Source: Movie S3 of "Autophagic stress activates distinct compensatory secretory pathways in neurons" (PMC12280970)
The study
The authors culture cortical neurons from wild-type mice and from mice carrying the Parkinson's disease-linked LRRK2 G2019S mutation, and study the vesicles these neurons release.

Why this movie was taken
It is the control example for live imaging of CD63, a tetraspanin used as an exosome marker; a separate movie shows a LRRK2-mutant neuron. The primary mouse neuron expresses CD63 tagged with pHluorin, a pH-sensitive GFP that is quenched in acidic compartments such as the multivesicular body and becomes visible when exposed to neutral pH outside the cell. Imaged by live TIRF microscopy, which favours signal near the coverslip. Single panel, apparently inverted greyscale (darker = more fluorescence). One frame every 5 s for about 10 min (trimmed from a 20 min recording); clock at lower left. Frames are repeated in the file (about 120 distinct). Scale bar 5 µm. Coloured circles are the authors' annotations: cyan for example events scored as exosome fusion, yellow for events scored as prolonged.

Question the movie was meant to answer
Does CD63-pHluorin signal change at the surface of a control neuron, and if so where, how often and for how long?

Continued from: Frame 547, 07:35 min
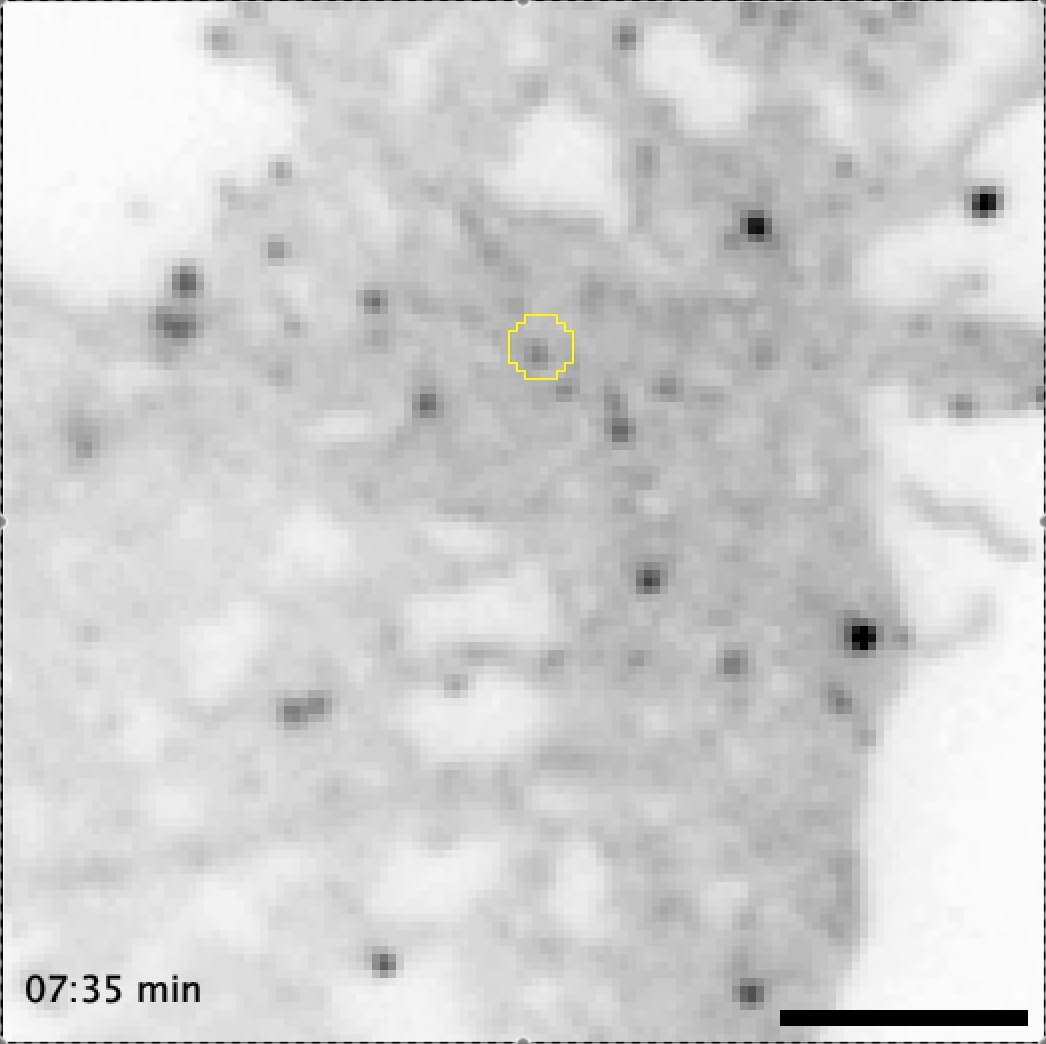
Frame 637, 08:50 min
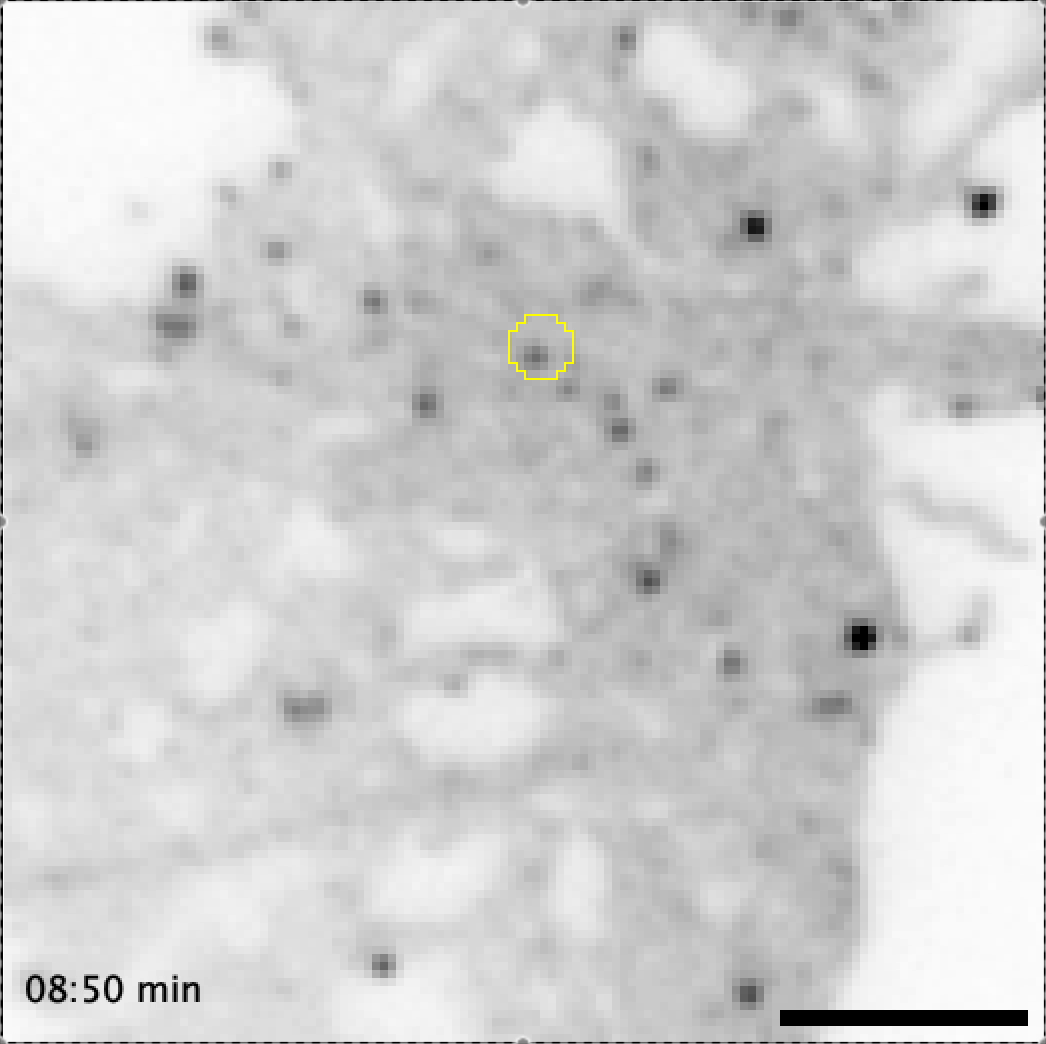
The neuron brings CD63 into view at three places, but none is a convincing MVB fusion. The strongest is on the short, thin process beyond the right margin: at 08:20 a spot brightens abruptly, falls to about half by 08:25 and then flickers through 08:50. A small fusion could do this, but CD63 moving in and out of the evanescent field, or a fluttering process, explains the repeated changes better. In cultured hippocampal neurons candidate fusions sit mostly on the soma (PMC7080514).

About 1 µm below the central pair, a moderate compact punctum is present at 08:50 but not at 08:35. It is far dimmer than the earlier flares and lies near where a faint CD63 spot came and went before, so a returning near-neutral endosome is more likely. A small fusion remains possible until its decay is seen.

Beside the stable punctum below, a weak haze is broadest around 08:25, then becomes a small separate spot by 08:45. Cargo spreading from a pore should do the reverse, so this fits an endosome settling toward the membrane or CD63 clustering.

CD63 in the area scored as prolonged is still confined 5 min 15 s after it emerged, and slightly sharper at 08:50, with no sign of progressive loss.

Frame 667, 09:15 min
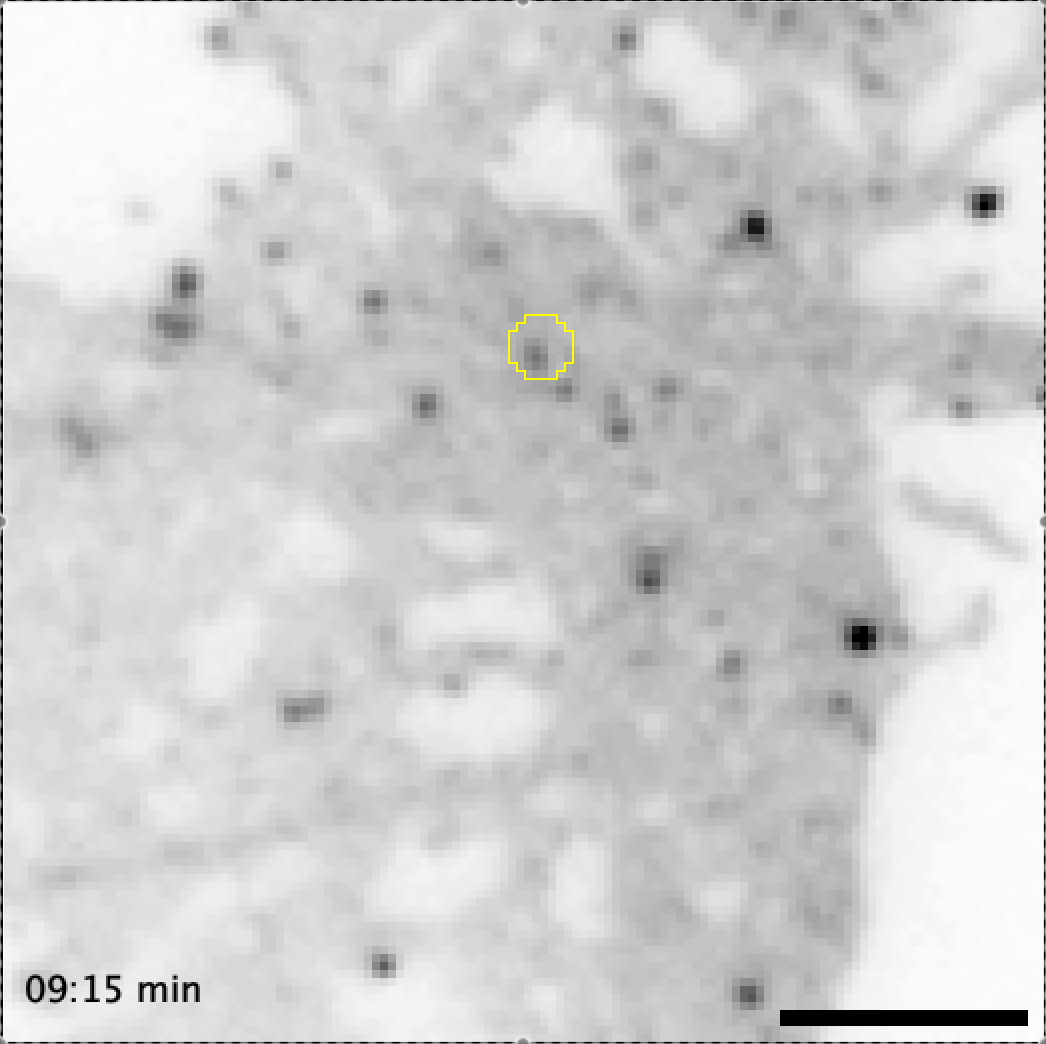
The neuron quickly loses the moderate CD63 punctum below the central pair: it is essentially gone by 08:55, faintly visible near the same place at 09:00, then nearly absent again. A small, brief release could do this, but its low intensity and weak return better fit a near-neutral endosome moving in and out of the evanescent field. On the thin process beyond the right margin, CD63 brightens once more at 08:55 and dims by 09:00; this second rise and fall at one place also fits reversible movement better than fusion.

The CD63 companion beside the stable punctum below draws closer, from nearly 1 µm away at 08:50 to roughly 0.5 µm by 09:00, and the two then form an elongated structure through 09:15. This supports endosome movement over cargo spreading from a pore. The companion may now be tethered to the stable structure, but two close spots cannot show that their membranes have joined.

CD63 in the area scored as prolonged remains confined 5 min 40 s after it emerged, only slightly elongated at 09:15. The neuron shows no new flare resembling MVB fusion.

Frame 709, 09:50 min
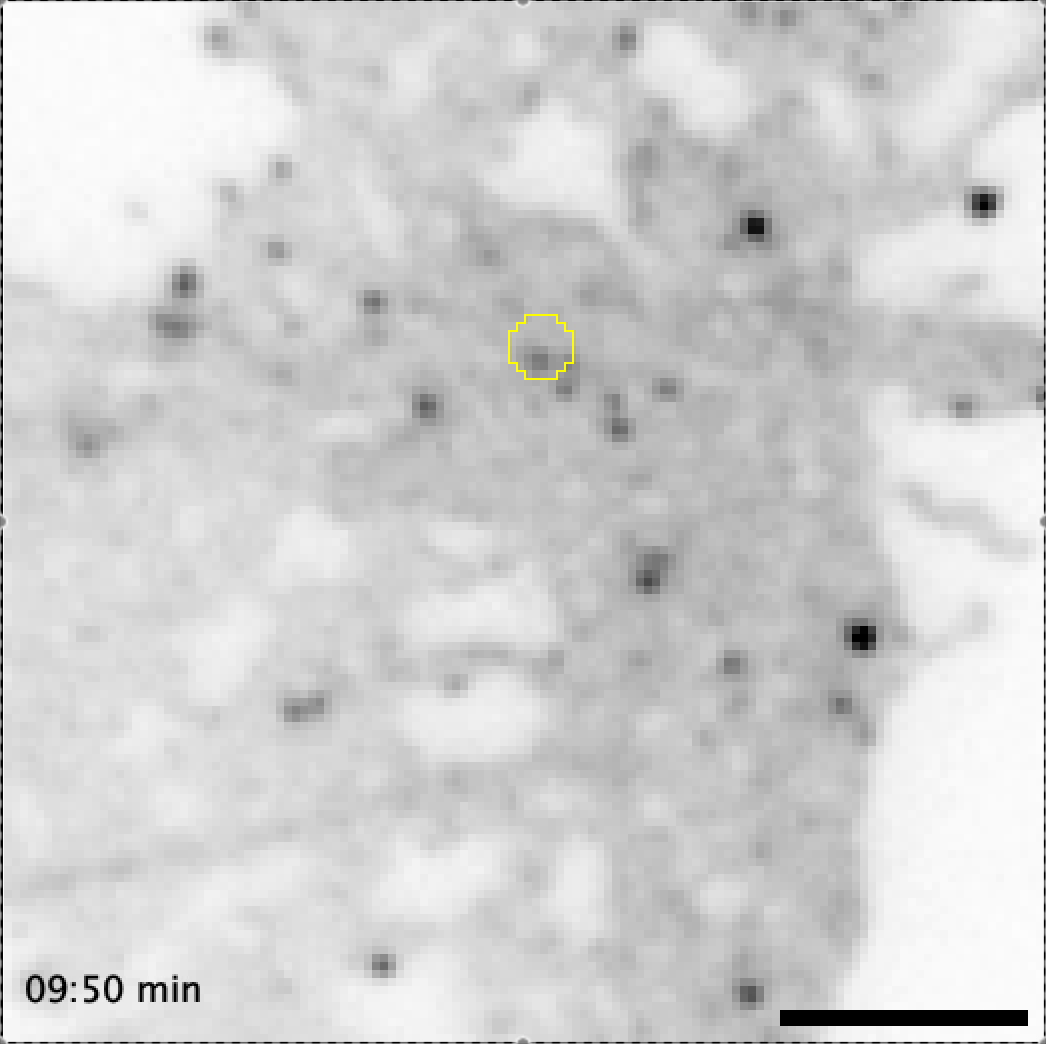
The neuron shows no new MVB fusion in these 35 s. CD63 in the area scored as prolonged dims from about 09:35, is weakest at 09:45, then recovers to a compact spot by 09:50. It has now stayed confined for 6 min 15 s since it emerged at 03:35. Recovery in place argues against final loss of cargo, and still fits either tethered exosomes or a docked, near-neutral endosome shifting slightly in depth.

To the right of the central pair, a faint CD63 spot appears at 09:35, lies nearer the lower punctum at 09:40, and is gone by 09:50. Its low intensity and sideways shift fit a passing endosome better than release. The companion of the stable punctum below stays beside it, which supports tethering.

So far, this control neuron's strong central flares (about 00:45, 02:40, 03:05 and 03:30) all fall in the first four minutes, within about 1 µm of each other. Fusion therefore looks infrequent here against a mostly persistent CD63 pool, though one field cannot set a rate. Spontaneous CD63-pHluorin events are also rare in cultured hippocampal neurons, seen in 4 of 34 cells over 5 min (PMC7080514).

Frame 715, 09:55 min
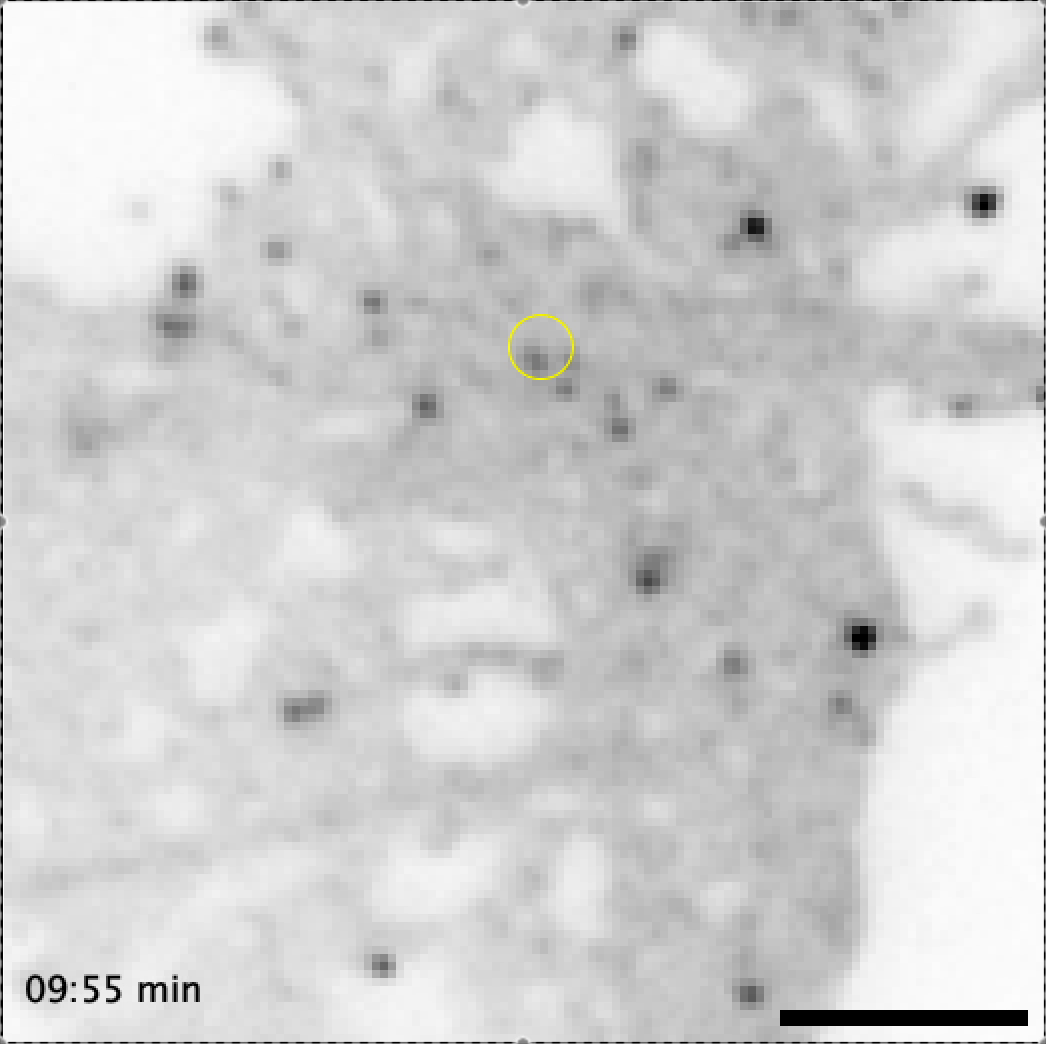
The neuron does not visibly change its CD63 distribution in these 5 s, and no new spot flares as expected for MVB fusion. In the area scored as prolonged, CD63 becomes slightly more elongated and perhaps a little weaker, but this is within its usual flicker and does not show spreading or loss of cargo. The structure has now stayed confined for 6 min 20 s since it emerged, far longer than the roughly 30 s signal beside it or the 80 to 90 s signal at the first probable fusion site.

CD63 near this membrane therefore seems to have at least two fates: brief exposure that ends abruptly, and long retention. The second could be exosomes held at the surface or a docked, near-neutral endosome. Brief removal of extracellular neutral pH, by an acid wash, could tell them apart: surface-exposed pHluorin should be quenched and an enclosed pool largely spared.

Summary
This neuron should sort CD63 into the vesicles of acidic multivesicular bodies (MVBs), where pHluorin is quenched. Fusion with the plasma membrane should neutralise the lumen and make CD63 visible abruptly. Throughout the movie, CD63 also forms a haze over the adherent membrane and about twenty puncta, most of them stable from 00:00 to 09:55.

The first probable fusion flared at 00:45 from a punctum that was already visible, declined slowly, was still bright at 02:05 and was lost by 02:10. A second candidate flared at 02:40, but within 5 s gave way to two displaced puncta that rose and fell, with a one-frame peak at 03:05, weakening the case for fusion. A third flared at 03:30, fell to about 60% by 03:45, partly recovered at 03:55 and dropped sharply at 04:00. Just above, weak CD63 stayed confined from 03:35 to the end. After that no comparable central flare occurred; faint spots appeared, shifted and vanished, probably as endosomes moved through the evanescent field. A thin process beyond the right margin lost contact with its neighbour by 02:20 and carried flickering CD63, most strongly at 08:20.

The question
Partly answered. CD63 signal changes near this control neuron's coverslip-facing membrane, mainly in one area about 1 µm across. I count three abrupt candidates in about 10 min (00:45, 02:40 and 03:30). The authors scored the first and third as exosome fusion; the second is weaker. They lasted 80–90 s, one frame at the original spot, and about 30 s. The prolonged signal lasts over 6 min and is still present at 09:55.

The movie does not prove exosome release, because lost signal could also mean retrieval or re-acidification, and CD63 was visible at both scored sites beforehand. In the companion LRRK2-mutant movie the authors mark five fusion and three prolonged events, against two and one here, but one cell each gives no reliable rate or comparison.

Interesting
1. CD63 repeatedly occupies the same places. The first flare, the right punctum of the 02:45 pair, the 03:55 rise and a faint residue lasting to the end lie together within resolution. This could be a preferred docking or fusion site, or one resident endosome moving in depth. I am confident of the overlap, not of its meaning; mapping events against chance in many cells, with Rab27 or SNARE markers, would test it.

2. The prolonged signal may not come from the 03:30 flare. CD63 appeared within about 0.2 µm of it at 02:15, 02:40 and 03:20, so a docked, near-neutral endosome is possible. A brief acid wash, then ammonium chloride, would separate surface-exposed, enclosed neutral and acidic pools.

3. The first signal ended suddenly. Tethered exosomes may have detached together, or the cell retrieved the structure. In HeLa cells tetherin holds exosomes at the surface (PMC5033606), yet its loss did not change how long CD63-pHluorin signals last (PMC5839777). Faster two-colour imaging with a pH-insensitive CD63 tag, and tether or endocytosis perturbation, could distinguish these.

